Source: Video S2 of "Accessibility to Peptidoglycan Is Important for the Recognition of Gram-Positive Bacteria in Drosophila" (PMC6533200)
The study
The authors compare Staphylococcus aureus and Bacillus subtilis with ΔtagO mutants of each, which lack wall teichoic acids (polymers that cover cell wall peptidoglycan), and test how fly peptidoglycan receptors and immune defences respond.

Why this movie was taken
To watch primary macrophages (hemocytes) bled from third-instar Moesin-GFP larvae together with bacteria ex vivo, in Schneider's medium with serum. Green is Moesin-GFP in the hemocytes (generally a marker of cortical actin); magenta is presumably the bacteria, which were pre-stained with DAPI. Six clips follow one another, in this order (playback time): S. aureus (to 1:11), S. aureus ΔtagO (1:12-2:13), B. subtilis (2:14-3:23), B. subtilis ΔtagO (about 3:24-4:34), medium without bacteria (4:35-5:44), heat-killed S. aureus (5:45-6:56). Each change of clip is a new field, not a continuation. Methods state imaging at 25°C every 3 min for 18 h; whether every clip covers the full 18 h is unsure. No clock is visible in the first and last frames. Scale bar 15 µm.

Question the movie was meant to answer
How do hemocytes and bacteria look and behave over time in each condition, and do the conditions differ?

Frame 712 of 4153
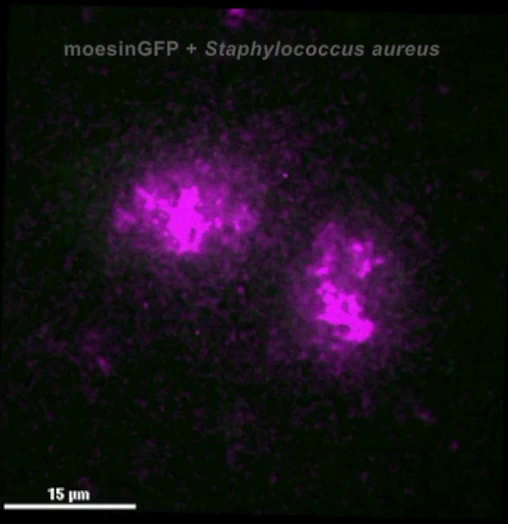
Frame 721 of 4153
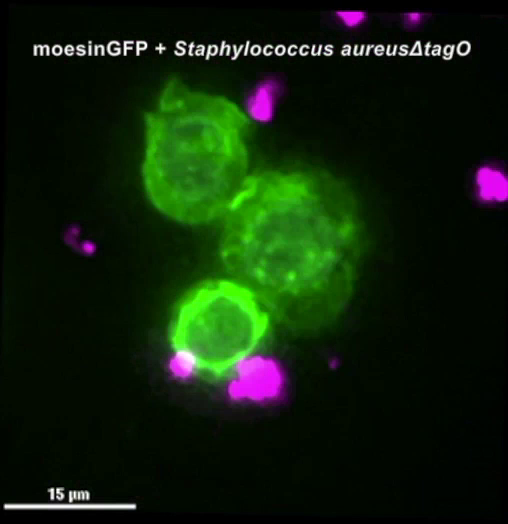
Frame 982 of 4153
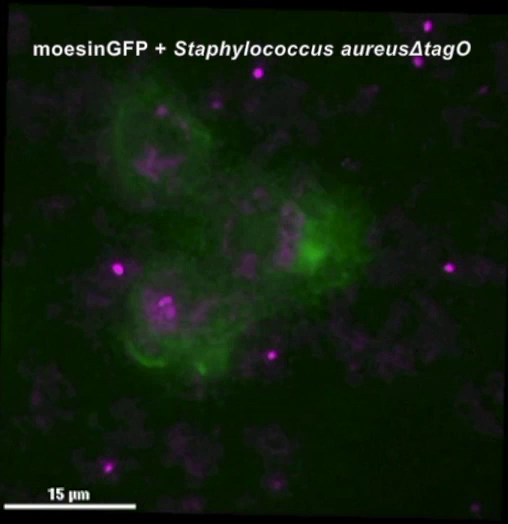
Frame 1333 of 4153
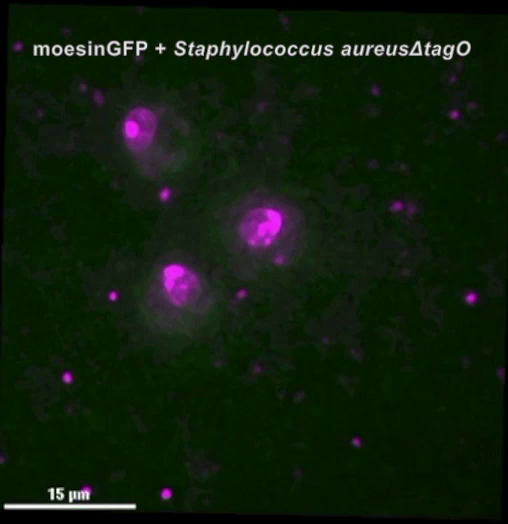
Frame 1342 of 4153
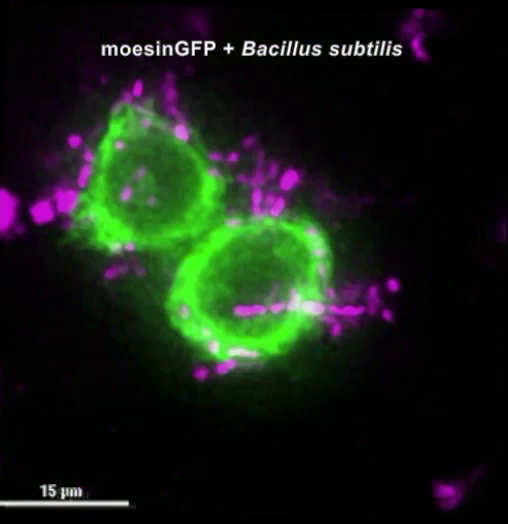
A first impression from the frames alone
Shared cortical fading followed by separate, sudden nuclear staining. Seen: the three Moesin cortices fade together (830, 949, 982), and compact nuclei are later strongly DAPI-positive (1067). The intermediate frames in my notes showed the nuclei switching on one at a time. Inference: there may be two processes. A dish-wide change (acidification quenching GFP, energy loss or display rescaling) affects all cells at once, and membrane permeabilisation is then cell-autonomous. Nuclei that stay whole argue against classic apoptosis.

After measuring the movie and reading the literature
Dying fly macrophages fade first, nuclei stain later
In all three fly macrophages filmed with a Staphylococcus aureus mutant, the green cell-edge label faded over overlapping times, and only afterwards did each nucleus abruptly take up DNA dye, one cell after another.

Two results narrow the claim. When only fine green structure is measured, the three S. aureus ΔtagO cells reach half-loss at frames 941, 957 and 970, a spread as wide as that of their nuclear staining. And one GFP-PGRP-LCx cell with the same mutant never loses its GFP before its nucleus stains. A dish-wide fade is therefore not shown.

What is seen is an order. In 3 of 3 ΔtagO cells, shape change stops, Moesin-GFP dims in place, and nuclei remain dim until GFP is nearly gone. Whole-cell curves nearly coincide, half-loss at 960-965, but blur between touching cells and common image processing may exaggerate this. Then each nucleus brightens within one sampled interval: middle by 1023, lower by 1030, upper by 1051. A blind search over the field picks out these three events first. The nuclei stay whole. The upper cell fades first and stains last.

The order also holds in 2 of 2 wild-type S. aureus cells: fade near 300, nuclear signal rising around 464 and 496, though less sharply. Heat-killed bacteria, medium and B. subtilis ΔtagO give no GFP collapse. That makes 5 of 5 Moesin-GFP cells in two fields.

The cause is untested. Acid quenching is disfavoured by the PGRP-LCx cell, although that cell is partly saturated and was imaged every 15 rather than 3 minutes. Denser imaging makes bleaching without resupply a serious contributor; constant bleaching alone fails because loss accelerates more than tenfold. Moesin-GFP breakdown also remains. Background green mirrors the cell signal (r=-0.994), and in mmc2 does so both ways, so intensities are probably rescaled per frame. The fade itself survives, because noise does not fall with it and magenta is not rescaled.

The paper reports death by shrinking and karyorrhexis, at about 1:15 h and 4:30 h. I found no mention of this sequence in its text passages, Figures 3 and 7, the graphical abstract or either supplement. In this ΔtagO field nuclei do not visibly fragment. By GFP and nuclear markers the mutant is not later than wild type, but that rests on one field each and an assumed time scale.

The nearest opened paper shows Moesin-labelled hemocytes freezing under an insect toxin (PMC2707623); GFP loss on death is known, usually by leakage (PMC6100089). What remains new is small: label loss before dye entry, in five cells.

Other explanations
1. Display or processing creates the fade: 0.1; distorts its amplitude, rate and apparent synchrony: 0.5. For: background mirrors cell signal in the main movie (r=-0.994) and in both directions in mmc2 wild type (r=-0.989 after frame 120). Against creating it: background rises as cells fall, noise is unchanged, magenta is not rescaled.
2. Photobleaching after protein synthesis stops: 0.3 as contributor. For: the mmc2 cell, imaged five times less often, did not fade. Against as sole cause: loss rate rises more than tenfold; live Moesin-GFP cells in other clips, same stated interval, keep GFP.
3. Proteolysis or release of Moesin-GFP: 0.25. For: fade seen with this fusion only. Against: no redistribution seen; the background rise is not safe evidence of release.
4. Acid quenching: 0.15. For: pattern-preserving. Against: mmc2 ΔtagO cell.
5. Each cell dies on its own clock and the fades merely overlap: 0.4. For: high-pass spread 29 frames, uneven motility stop. Against: whole-cell curves nearly coincide.
6. Focus loss: 0.03; magenta stays sharp.
7. Classic apoptosis with nuclear fragmentation: 0.07; ΔtagO nuclei stay whole, 3 of 3. Wild-type nuclei are too blurred to judge.

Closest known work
Nearest opened: PMC2707623 (passages): Drosophila embryonic hemocytes labelled with GFP-moesin freeze with protrusions retained after Photorhabdus or toxin Mcf1, and many are later lost by apoptosis. Same: frozen Moesin-labelled hemocytes before death. Differs: in vivo, other bacterium, within about 20 min. Left as new: Moesin-GFP loss before nuclear dye entry, with S. aureus ex vivo, in 5 cells.
PMC6100089 (passages): GFP falls on cell death, attributed mainly to leakage after membrane perforation. Differs: here most GFP is lost before DAPI entry.
PMC9519016 (passages): S. aureus causes necroptosis of mouse macrophages; LDH and PI measures.
PMC6533200 (passages): source; death and timing only.
PMC3528736 (abstract only): riboflavin and pyridoxal reduce EGFP photostability.
Ten searches found no report of this sequence; the search covers only titles and abstracts of open papers.

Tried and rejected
Came out against: high-pass test of synchrony (spread 29 frames); mmc2 test of GFP loss (0 of 1). Rejected: defocus; gain drop; constant-rate bleaching alone; background rise as released GFP, unsafe since mmc2 mirrors in both directions. Controls for the step search: largest lasting magenta steps 17 in heat-killed and 14 in medium; B. subtilis clips give 59 and 80 at positions not matched to nuclei, and wild-type S. aureus gives larger early steps (94, 81, 67 before 125 frames, the 67 being the left cell at 449), so the search is selective only in the ΔtagO, heat-killed and medium clips. Whether steps there are drifting bacteria was not traced. Heat-killed cells change brightness independently, so asynchrony can be detected. True frame interval could not be measured at every-7th-frame sampling. Motility stops well before the fade in ΔtagO top and mid, and mostly by frame 57 in wild type with later movement in the right cell.

